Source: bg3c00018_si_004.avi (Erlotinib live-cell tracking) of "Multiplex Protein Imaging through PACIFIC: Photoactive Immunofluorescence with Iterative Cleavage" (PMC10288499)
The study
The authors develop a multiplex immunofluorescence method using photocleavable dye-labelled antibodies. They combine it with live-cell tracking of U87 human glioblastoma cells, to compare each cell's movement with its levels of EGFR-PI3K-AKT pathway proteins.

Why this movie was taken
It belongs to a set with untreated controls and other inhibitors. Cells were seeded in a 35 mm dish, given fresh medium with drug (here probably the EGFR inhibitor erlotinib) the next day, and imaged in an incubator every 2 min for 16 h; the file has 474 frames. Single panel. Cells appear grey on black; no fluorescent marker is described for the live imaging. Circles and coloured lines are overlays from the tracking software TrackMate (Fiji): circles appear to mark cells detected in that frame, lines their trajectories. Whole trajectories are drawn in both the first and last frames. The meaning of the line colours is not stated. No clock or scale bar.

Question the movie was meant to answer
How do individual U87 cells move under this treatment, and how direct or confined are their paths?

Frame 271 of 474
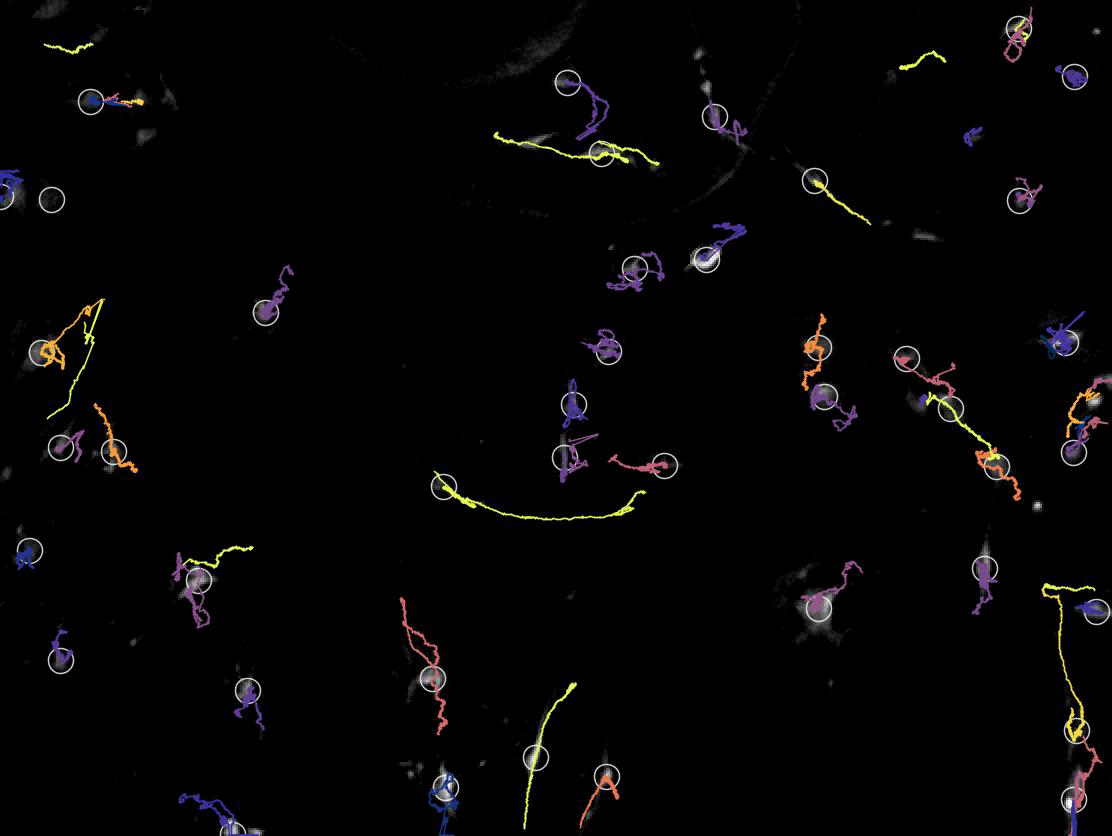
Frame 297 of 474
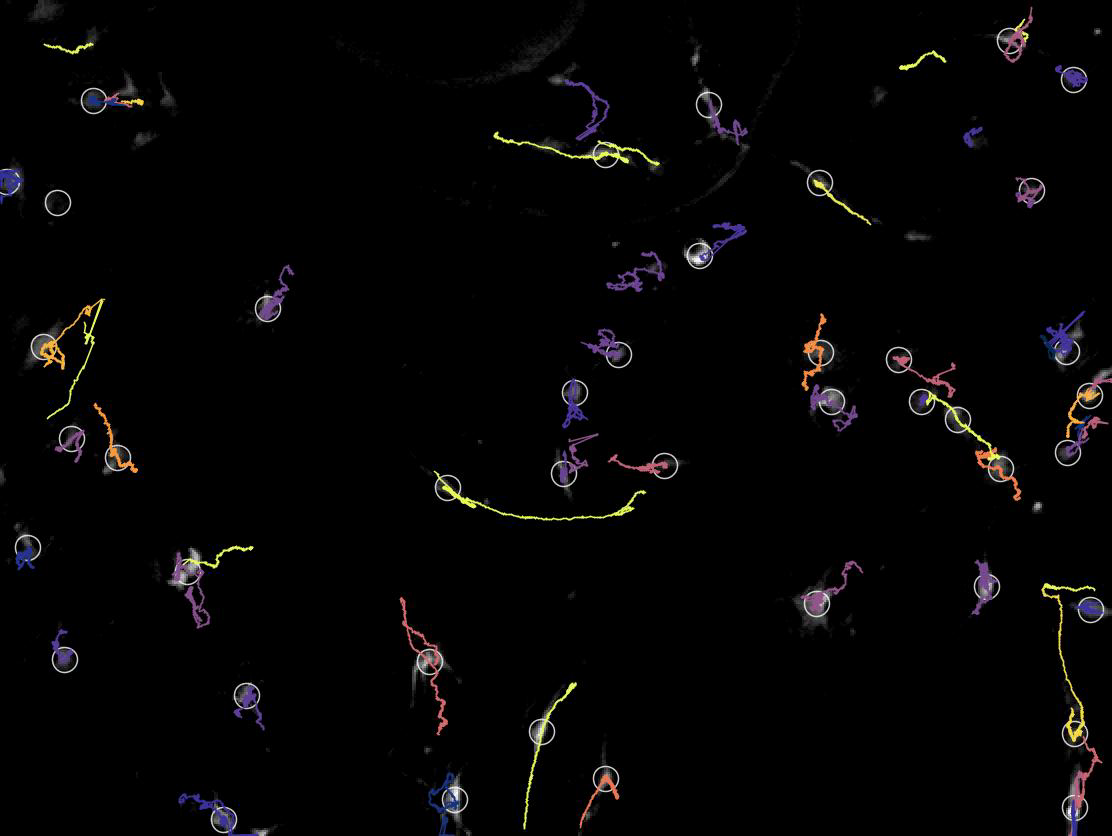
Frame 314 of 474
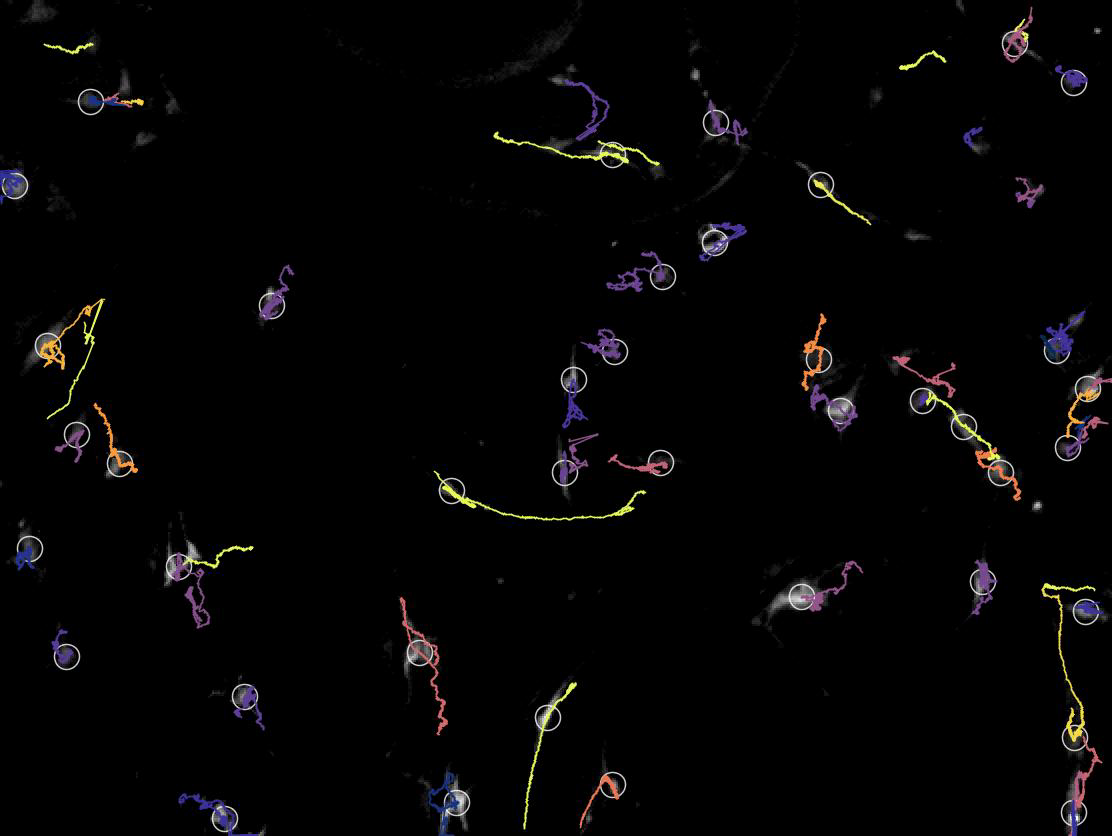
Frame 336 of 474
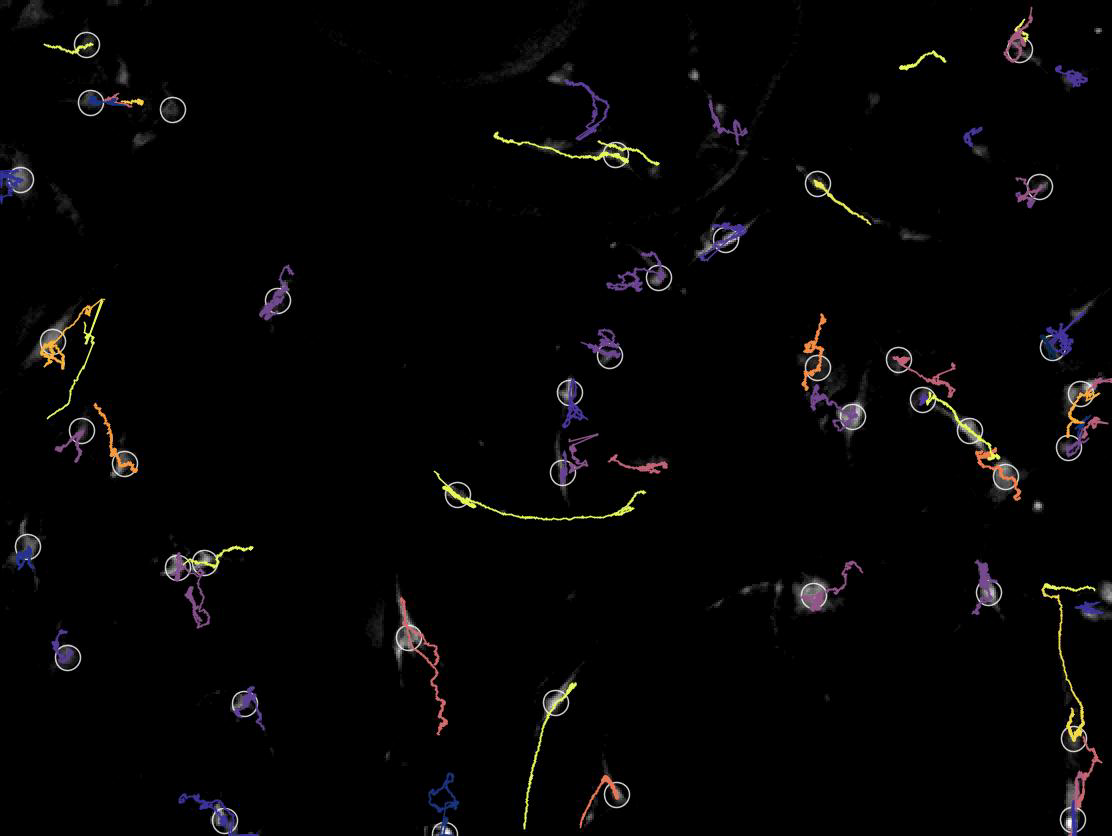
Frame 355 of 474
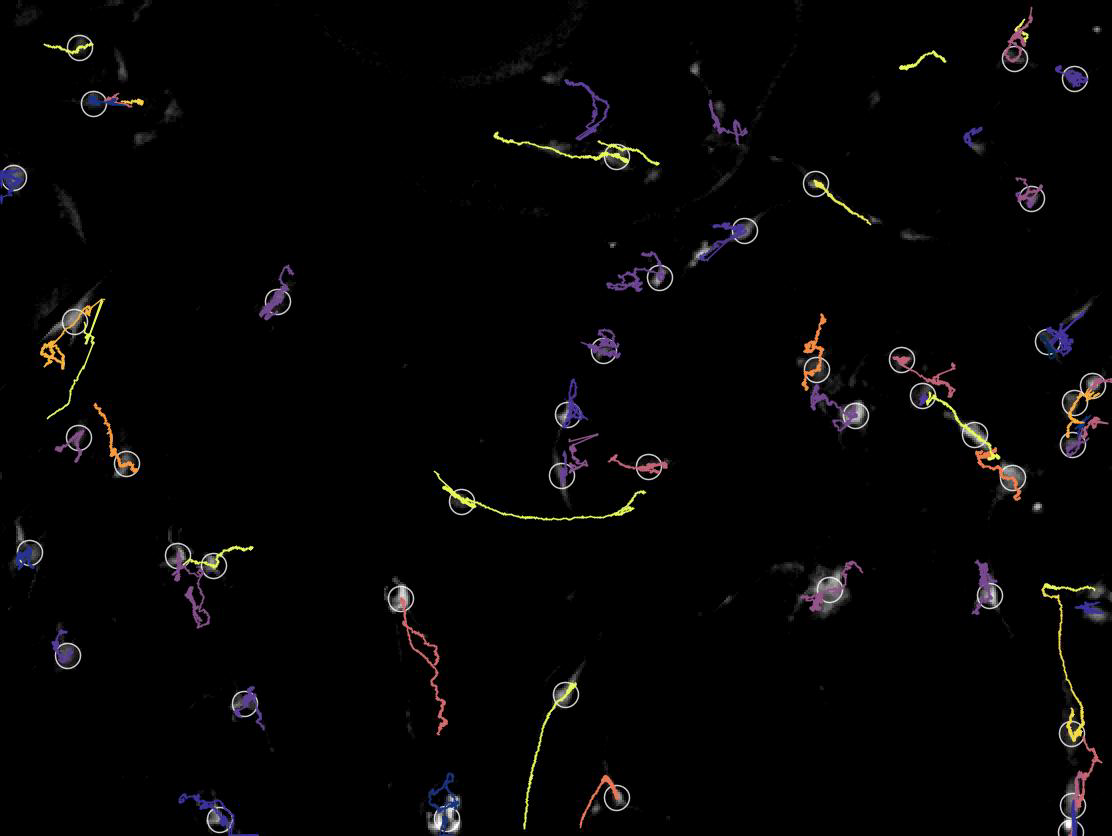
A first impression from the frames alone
After recoil and division, one daughter returns to the mother's exact former body position. Seen: the spindle's detected body sits near one place for over 8 h, then snaps about one and a half body widths to its lower-left end. It stays compact for about an hour and becomes two bodies along the old axis. By frames 352-396 the tracked body is back within a fraction of a circle width of the mother's pre-collapse position and stays there to the end, while the other lies toward the recoil end. Established: retraction fibres and residual adhesions can guide division axis and re-spreading. Inference: the adhesive footprint survived a recoil that moved the whole body off it, so it guided where a daughter settled as well as the axis. To TrackMate this looks like a zigzag reversal of one confined cell.

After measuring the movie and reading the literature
One daughter re-settles where its mother's body lay
One long cancer cell snapped to one end, rounded up and appeared to split in two, and over about an hour and a half one of the two bodies crept back to where the mother's body had been; daughters refilling their mother's footprint is already known, and here the exact return was seen in only one cell.

First, what cannot be shown. With no nuclear marker and a display that is 92% black, neither two nuclei nor retraction fibres can be seen, so the proposed mechanism is untested.

What is seen is one spindle-shaped cell whose tracked body sits at (739,226), collapses 49 px to its lower-left end between frames 269 and 270, stays round for about an hour and shows two lobes from about frame 301. The tracked body then creeps back, reaching 7 px from the mother's position by frames 345-375 and about 2 px by 410-440. The first reader was right about that.

Several details go against the rest. The mother had drifted 26 px and was steady only from about frame 200. The lobes first lie roughly across the old axis. The return takes about 1.6 h. Around frames 376-393 the sister draws in toward the tracked body, and only one body is visible afterwards. Whether she slid alongside, dimmed or fused is open.

The finding's own refutation test was run with overlay pixels removed. The pair overlaps the mother's visible area hardly at all (Jaccard 0.07; 7 of 71 rotations do as well), whereas the later single body does overlap it (0.26; 0 of 71). The mother against her earlier self scores 0.79 and the rounded cell 0.05. Because little of the mother is visible free of overlay, this is weak in both directions.

The count is 1 of 2 recoiling cells measured in this movie: the second passes within 7.6 px of its mother's position and moves on to 36 px. None of five other movies gave a return-and-stay in the episodes sampled; daughters spread along old arms and travel on. Two cells in si_006 shorten and come back with no visible division.

One-sided mitotic rounding followed by re-spreading over the mother's place remains the best account (about 65%). A single cell that failed to divide is the main rival (about 25%), and fixed marks on the dish may contribute.

The source passages, Figure 5 and Figure S25 reduce each track to a confinement ratio and do not mention divisions. Footprint re-occupation by daughters is in print in PMC7614879, and PMC4910015 links edge retraction to division axis. What is left is a recoil before the return, in one cell. By definition such a detour adds path without net distance, so it lowers a confinement ratio (inference from Figure S25).

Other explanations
1. One cell that rounded, blebbed or failed cytokinesis and re-spread (about 25%). For: the bodies come together at about 380-393 and one is visible after; it is this single body, not the pair, that matches the mother's place; si_006 cells return with no visible division. Against: two spindles with a black gap for about 30 frames, though sub-threshold cytoplasm could hide a bridge.
2. Static substrate geometry as sole cause (about 10%). For: fixed faint arcs run near and roughly parallel to the spindle. Against: (71,211) regains its angle away from those arcs.
3. Chance placement on a shared axis: not excluded for the pair (7 of 71 rotations).
4. Tracker identity switch: rejected for the jump and return, which are visible in pixels; real but brief at 382-390.
5. Stage drift: rejected; neighbours stay still as the target jumps.
6. Erlotinib effect: no support; treatment is known only by file order, and spreading along arms also occurs in control si_001.

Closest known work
PMC7614879 (passages opened; Ganguli et al. 2023) is nearest: retraction fibres give mitotic cells a memory of interphase shape and daughters re-spread along them 'to re-occupy the interphase footprint of their mother', with a mother-daughter Jaccard index in MCF10A. Same: footprint re-occupation, stated as established. Differs: epithelial cells and Ras; their index removes displacement, so return after an eccentric recoil is not scored. Left as new: only that variation, in one U87 cell.
PMC4910015 (passages opened): edge retraction during rounding predicts the HeLa division axis through retraction fibres. Same: one-sided retraction and adhesion geometry. Differs: spindle axis, not where daughters settle.
PMC7521479 (abstract only): division along the interphase axis. PMC10165398 (abstract only): interphase cells round on partial loss of adhesion, relevant to rival 1.

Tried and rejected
Overlap with overlay pixels filled in: rejected as inflated, replaced by a check. An earlier reading that both bodies lie inside the mother's footprint, from the kymograph: withdrawn, because the mother's lower arm there is barely above the residue in empty late frames and only 8% of pair area overlaps. A faint lower-left arm is visible just before collapse. Bright-blob search for divisions: many hits were not divisions, so events were judged by eye. Ring detection failed on most si_006 frames. Searches for re-fusion in glioblastoma and an earlier HeLa footprint study gave nothing closer.

